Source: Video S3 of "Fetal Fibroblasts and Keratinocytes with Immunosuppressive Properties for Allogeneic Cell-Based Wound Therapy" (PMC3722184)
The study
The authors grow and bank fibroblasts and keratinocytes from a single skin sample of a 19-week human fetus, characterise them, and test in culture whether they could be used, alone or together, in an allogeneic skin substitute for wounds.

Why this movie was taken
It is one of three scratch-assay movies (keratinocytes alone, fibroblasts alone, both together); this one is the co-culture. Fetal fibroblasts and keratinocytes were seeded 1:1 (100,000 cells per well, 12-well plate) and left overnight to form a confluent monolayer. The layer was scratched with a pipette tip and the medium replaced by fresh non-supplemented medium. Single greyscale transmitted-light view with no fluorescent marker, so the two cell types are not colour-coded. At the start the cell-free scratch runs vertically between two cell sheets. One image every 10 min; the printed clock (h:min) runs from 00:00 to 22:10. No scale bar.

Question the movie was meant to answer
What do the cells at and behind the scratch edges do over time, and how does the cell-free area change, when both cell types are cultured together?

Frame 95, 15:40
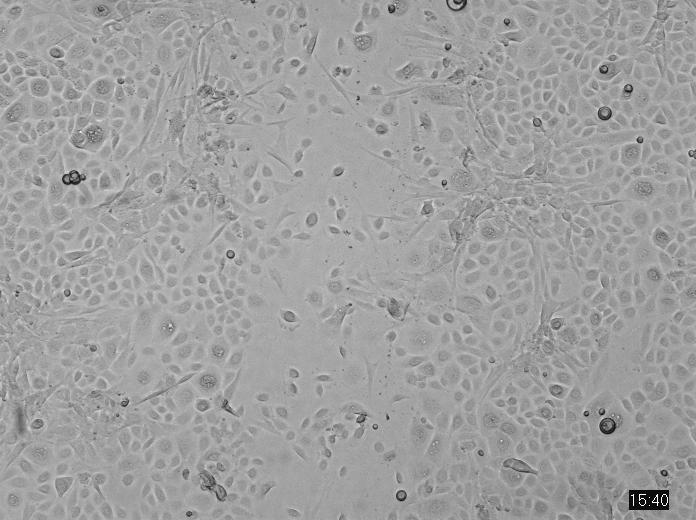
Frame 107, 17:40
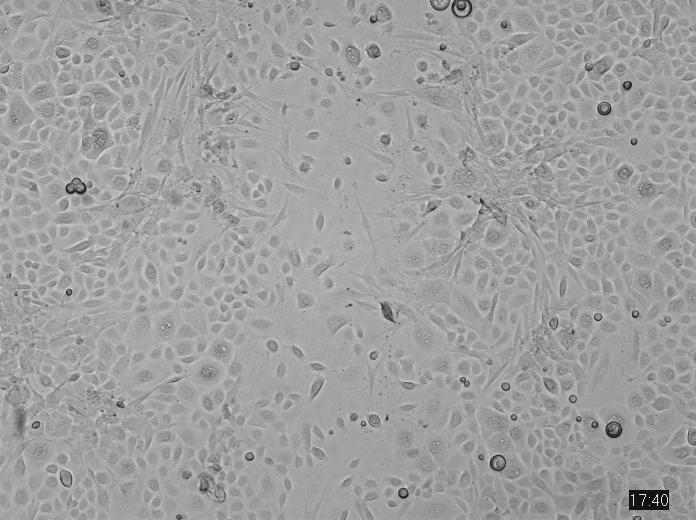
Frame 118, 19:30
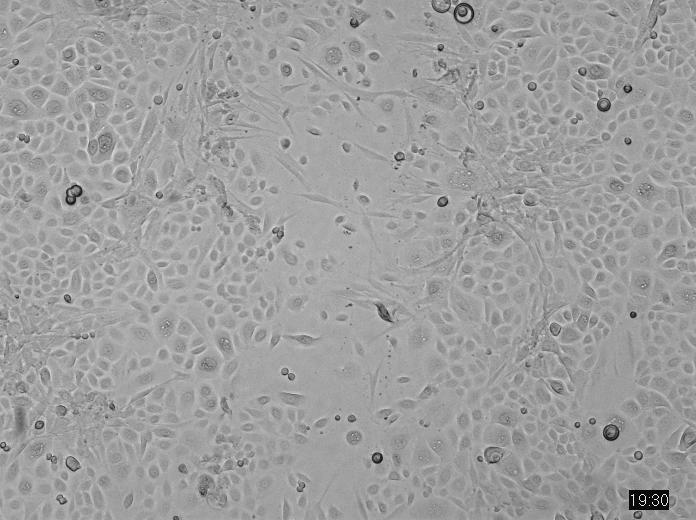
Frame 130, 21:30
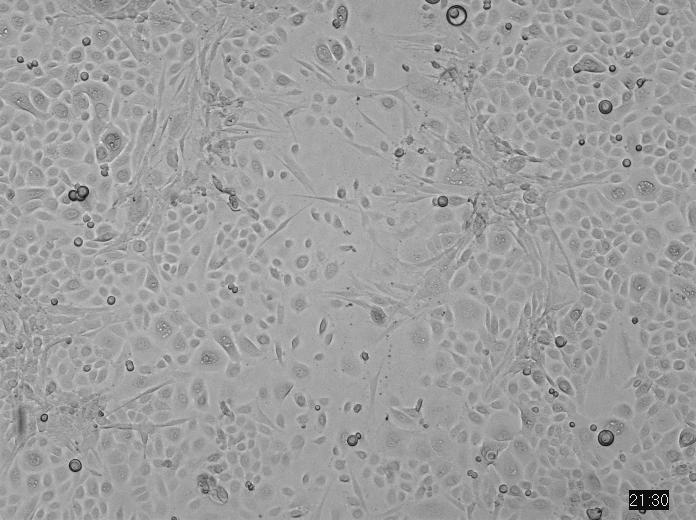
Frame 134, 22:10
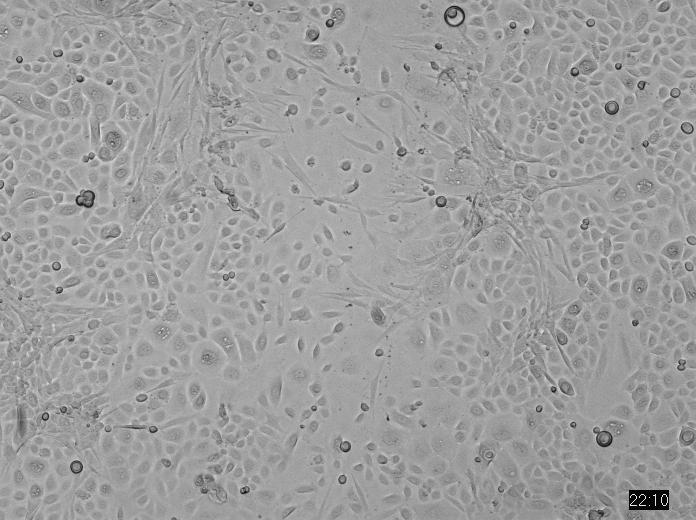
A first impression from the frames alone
Late field-wide rise in divisions, including cells far from the wound and a probable fibroblast. Seen: round-to-pair events become much more frequent after about 18:00, in the gap, at the left border and deep in both sheets. Established: changing medium or releasing cells from contact can push resting cells to mitosis many hours later; stromal KGF drives keratinocyte division. Inference: the delay and wide spread suggest a culture-wide signal starting at scratch or medium change rather than edge space alone. The possible 16:20-17:00 cluster means the onset may be earlier and less sharp than I wrote.

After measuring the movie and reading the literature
Divisions rise late, mostly far from the scratch
In one movie of scratched mixed fetal skin cells, 49 of 98 counted divisions fell in the last 6.3 of 22.3 hours, 27 of these deep in the layer and 5 in spindle-shaped, fibroblast-like cells; the cause is untested.

What cannot be answered comes first. There is no unscratched culture, no matched-density culture, no second co-culture field and no growth-factor blockade, so neither the wound nor any signal can be named as the cause.

What is seen is sound. I scored rounded cells from all three movies as shuffled strips without time or movie labels, accepting only flat cell, round cell, pair (second pass). The co-culture gave 98 divisions, 49 of them in the last 6.3 of 22.3 hours: 3.1 per hour before 16 h and 7.7 after. That boundary came from the data; at the reader's own 18 h the rates are 3.4 and 8.3 (p=6e-5), and none of 1000 uniform shuffles matched the change-point. Onset lies between 15:00 and 19:10. Cell number rises far too little to explain this, and contrast falls rather than improves. A lull at 12-16 h exaggerates the step.

"Field-wide" needs narrowing. The first 120 px behind the edge is nearly flat in rate; the rise is strongest farthest away (180-300 px: 4 divisions before 16 h, 14 after). The gap also rises, partly because cells fill it. The "probable fibroblast" is five cells by shape: spindles that round, split and respread, all between 17:50 and 20:20, with a sixth, earlier and ambiguous.

The keratinocyte movie shows no significant rise (34 then 16 divisions, 2.1 then 2.5 per hour), with 2 of 50 divisions in the far sheets against 48 of 98 in the co-culture. This argues that scratch and medium change were not sufficient there. Three results weaken that contrast: the early/late ratios differ only at p=0.054; 21 of the 48 far co-culture divisions came before the rise, so the difference is largely there from the start; and the keratinocyte layer is 15-20% denser and its divisions were harder to detect (15 of 50 found in the first pass, against 79 of 98). The fibroblast movie has three divisions, all late, too few to weigh.

Exchange of growth factors is the simplest reading: HGF, GM-CSF and IL-8 are raised in co-culture at 48 h, and contact with fibroblasts speeds keratinocyte growth (PMC3401236). KGF is untested, and synchrony from plating the evening before remains a real rival.

The source paper reports only closure at 5 h and 20 h. A delayed division burst set back from a wound is known in fly epithelium (PMC11419669). New here are the hourly timing and position in a human skin co-culture: a new case of a known kind.

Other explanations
1) Partial synchrony from trypsinisation and plating the evening before, unrelated to the scratch, about 25%. For: rise is strongest farthest from the edge, and 3 of 3 fibroblast-only divisions are late. Against: keratinocytes alone do not clearly rise, unless density blocks them.
2) Density or contact release, about 18%. For: the co-culture is looser. Against: far-left blob density barely changes (53.6 first, 53.6 last frame, per 10,000 px: exact values 54.0 and 53.6) while far-left divisions rise from 0.62 to 2.5/h.
3) Chance clustering in one field, about 9%. For: a lull at 12-16 h, and 10 late divisions cluster at far left. Against: none of 1000 shuffles matches, and the rise persists without far left.
4) Detection artefact, about 3%. Against: plain round-to-pair sequences, shuffled scoring, lower late contrast.

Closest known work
Nearest, opened: PMC3401236. Human keratinocytes touching fibroblasts proliferate faster in the first 5 days, tied to HB-EGF, IL-1alpha and TGF-beta1. Same: co-culture raises division. Left as new: hourly timing, position relative to a scratch, and late spindle-cell divisions; that paper counts at 5, 10 and 15 days.
Opened: PMC11419669. Wounding the fly pupal wing triggers a synchronised division burst set back from the edge and, for large wounds, across the field. Same: delayed burst sparing the edge. Differs: 100 min, in vivo fly epithelium, unwounded control.
Not opened (abstract opening only): PMC3407559, KGF/FGF7 from cholesteatoma fibroblasts; a mechanism lead only.
PMC3722184 is the source (opened).

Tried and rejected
Plain blob and loose template counts followed contrast and debris, not mitosis. A correlation filter passing only 48% of verified divisions was replaced. An 18:00 onset and a special rise at the left border were not supported. In the fibroblast movie one early pair-like object (frame 12) was too unclear to accept. A far-field panel of the keratinocyte movie was shown but not scored. Searches found no hourly mitosis timing in scratched skin co-culture; a limited search.

